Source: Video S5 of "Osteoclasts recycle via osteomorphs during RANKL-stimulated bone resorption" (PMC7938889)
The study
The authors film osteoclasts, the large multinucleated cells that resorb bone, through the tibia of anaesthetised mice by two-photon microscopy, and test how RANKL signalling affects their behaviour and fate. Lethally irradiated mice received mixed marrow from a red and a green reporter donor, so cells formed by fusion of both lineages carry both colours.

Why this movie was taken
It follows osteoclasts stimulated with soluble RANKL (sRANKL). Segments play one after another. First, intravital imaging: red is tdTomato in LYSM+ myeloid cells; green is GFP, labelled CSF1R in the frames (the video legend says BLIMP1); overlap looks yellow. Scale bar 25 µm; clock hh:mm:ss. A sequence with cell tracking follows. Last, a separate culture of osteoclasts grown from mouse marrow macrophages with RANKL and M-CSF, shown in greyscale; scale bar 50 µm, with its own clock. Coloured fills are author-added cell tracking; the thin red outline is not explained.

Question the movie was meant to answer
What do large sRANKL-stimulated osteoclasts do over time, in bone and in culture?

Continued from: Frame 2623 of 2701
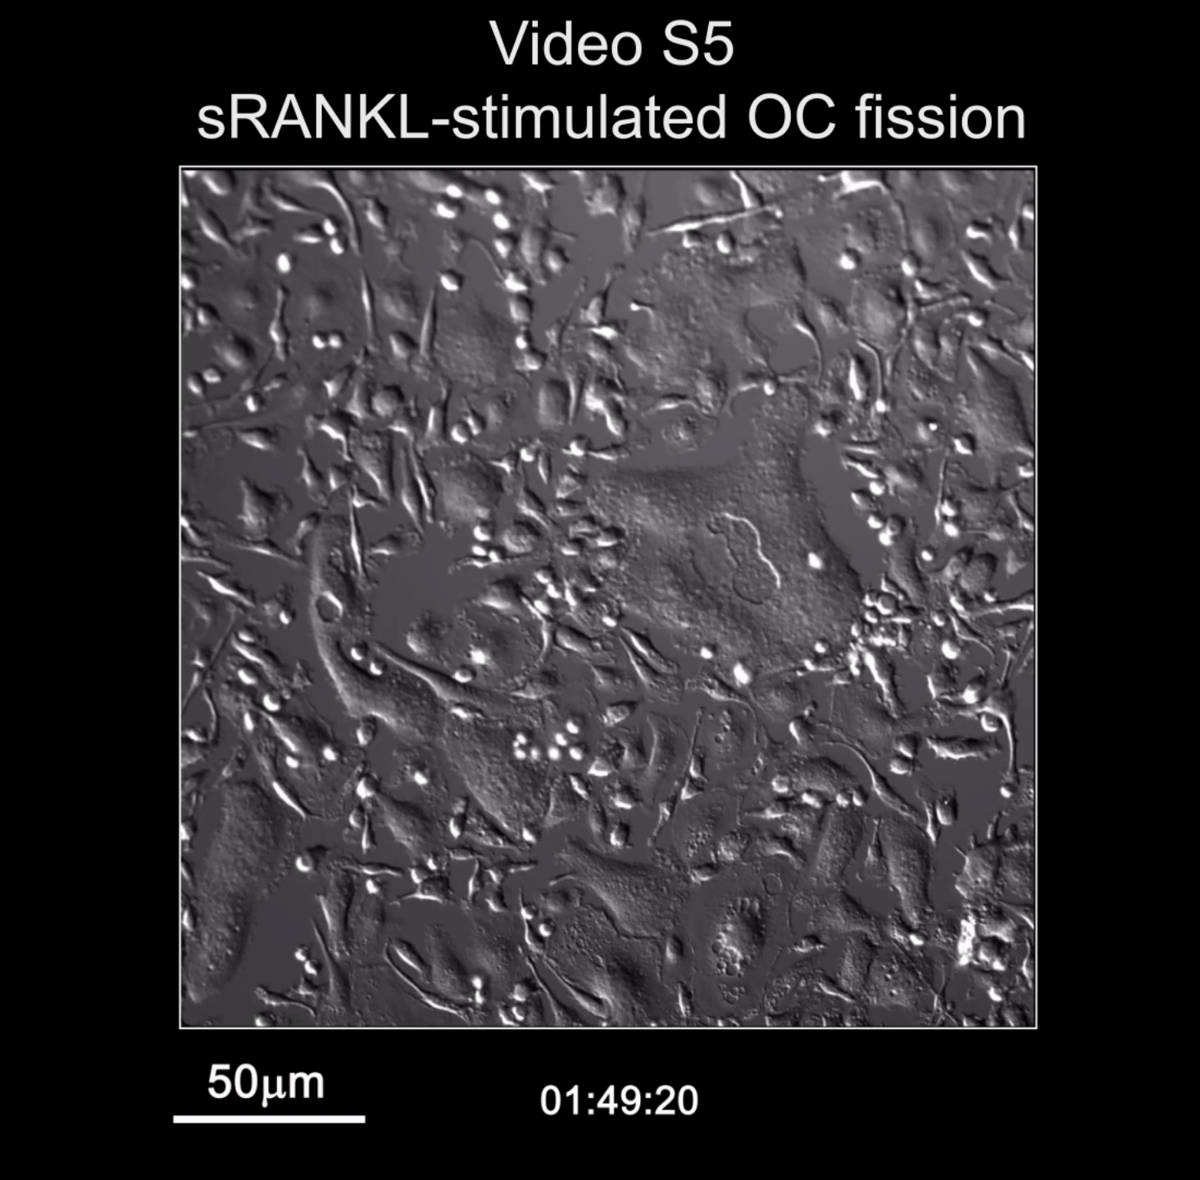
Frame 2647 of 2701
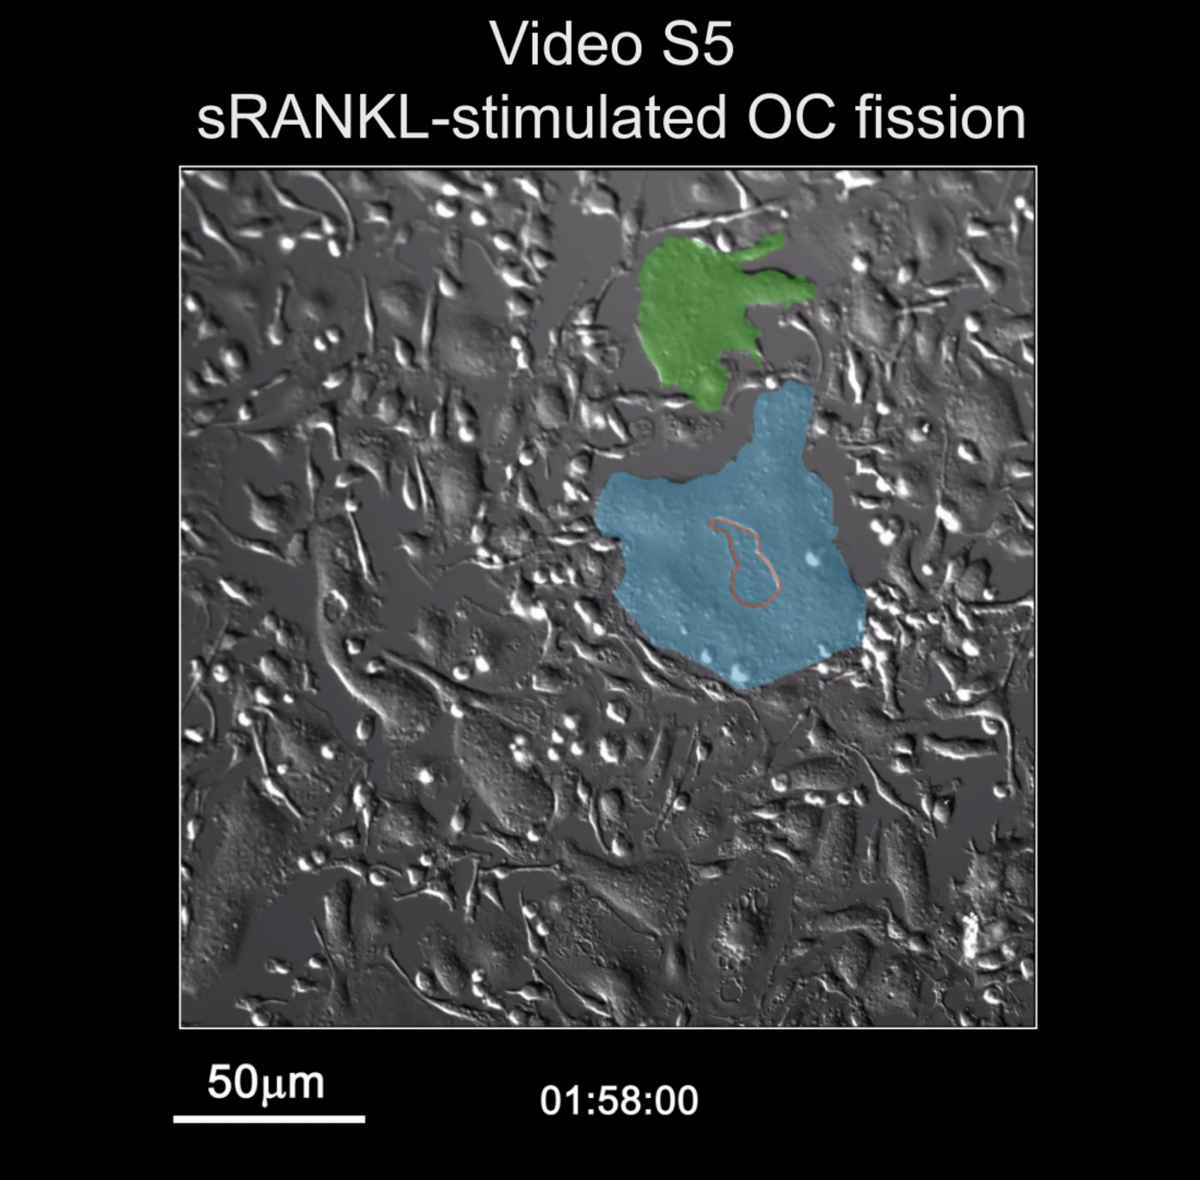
The two osteoclasts stay distinct and well spread at 1:54–1:58, nearly an hour after the authors marked fission, but they remain close and complete detachment is still not certain. The tracking shows an upper cell roughly 45 µm long and a lower one about 80 µm, covering about 1,150 and 3,300 µm², so the parent has divided roughly one to three. Neither shows obvious rounding or fragmentation, which again argues against apoptosis.

Both keep remodelling their edges. The lower cell's margin facing its sister continues to draw back beside the arm, baring more substrate and leaving the arm about 15 µm wide. The arm is therefore at least partly shaped by retraction around it, not only by outward reach. Local podosome turnover probably lets one stretch of edge release while another holds.

The traced outlines come within about 8 µm of each other, and a short taper from the upper cell, the last of the tether, points at a rounded cell sitting beside the arm's tip. Re-fusion, or a fine remaining link hidden by that cell, is possible but not seen. The outlined feature persists, still unexplained.

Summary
Osteoclasts form when myeloid precursors fuse under M-CSF and RANKL, and this movie suggests they can also divide without the rounding and cleavage of mitosis. In sRANKL-treated bone, a giant osteoclast began as continuous LYSM-tdTomato-positive cytoplasm. By 36–37 minutes it had gathered its body and left a narrow bridge to its lower lobe, which was still faintly visible at 1:55 and gone by 1:57. Nearby, an upper tdTomato-bright mass became three main bodies by about 1:45, after a brief re-contact. By 2:14 the giant had parted from its arm at the field edge, and from 2:16 it furrowed into a column of lobes, then into separate pieces by 2:42. Some pieces joined the edge group, which seemed to merge and part again at 3:03–3:07. At 3:26 the main pieces carried both reporters.

In culture, a single spread osteoclast narrowed its neck to a thread by 0:59. The thread still spanned the gap at 1:24 and then shortened as the lower cell reached back, leaving two unequal, spread cells at 1:58. Probably, territories pull apart on separate adhesions while actomyosin narrows the cytoplasm between them; neither adhesions nor actomyosin was imaged.

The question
Large sRANKL-stimulated osteoclasts appear to divide into smaller cells in bone, and osteoclasts raised with RANKL do so in culture. The movie answers this partly. In culture, one tracked cell (frame 2287) becomes two spread cells joined only by a thread (2623), and both stay spread (2647), though the moment of detachment is not resolved. In bone, the bridge narrows (211, 997) and is lost, the field-edge arm parts and the body divides (349), and the main pieces share both reporters (469). The authors' fate map counts five cells from one parent, with two of them briefly given one identity (998–2287). The main piece stays compact for over 40 minutes, unlike a laser-damaged osteoclast in another movie of this study, which crumbled within a comparable time. Depth overlap, tissue shifts and touching neighbours leave some parentage and the re-fusion uncertain. Long-term survival and nuclear sharing are not shown, and without an untreated comparison in this movie, neither is sRANKL's causal role.

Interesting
1. A long-lived tether precedes separation, and the first bone label and the culture label appear while a strand is still visible: by over an hour in bone and at least 17 minutes in culture. Sisters might exchange cytoplasm late in division. The thread is clear in culture and moderately certain in bone; open continuity is untested. Photoactivating a cytosolic dye in one half, with a membrane marker, would test it.

2. The giant seems to divide in two ways: slow stretching of a bridge, then furrowing of a compact body within about 15–25 minutes. This could mean adhesion-driven traction first and cortical contraction later. I am moderately sure of the sequence and unsure of the mechanism. Imaging F-actin, myosin and podosomes while inhibiting myosin II would separate them.

3. Division looks unequal and possibly reversible. The cultured products cover about 3,300 and 1,150 µm², and the larger one reaches back toward its sister; in bone, freed pieces seem to join other daughters. In other cultures, separated osteoclasts can return and fuse (PMC3349023), and a review of the intravital work describes such recycling under RANKL (PMC9718877). The size difference is clear; re-fusion here is a guess. Labelling nuclei and membranes in three dimensions and following each daughter's resorption, survival and fusion would test it.

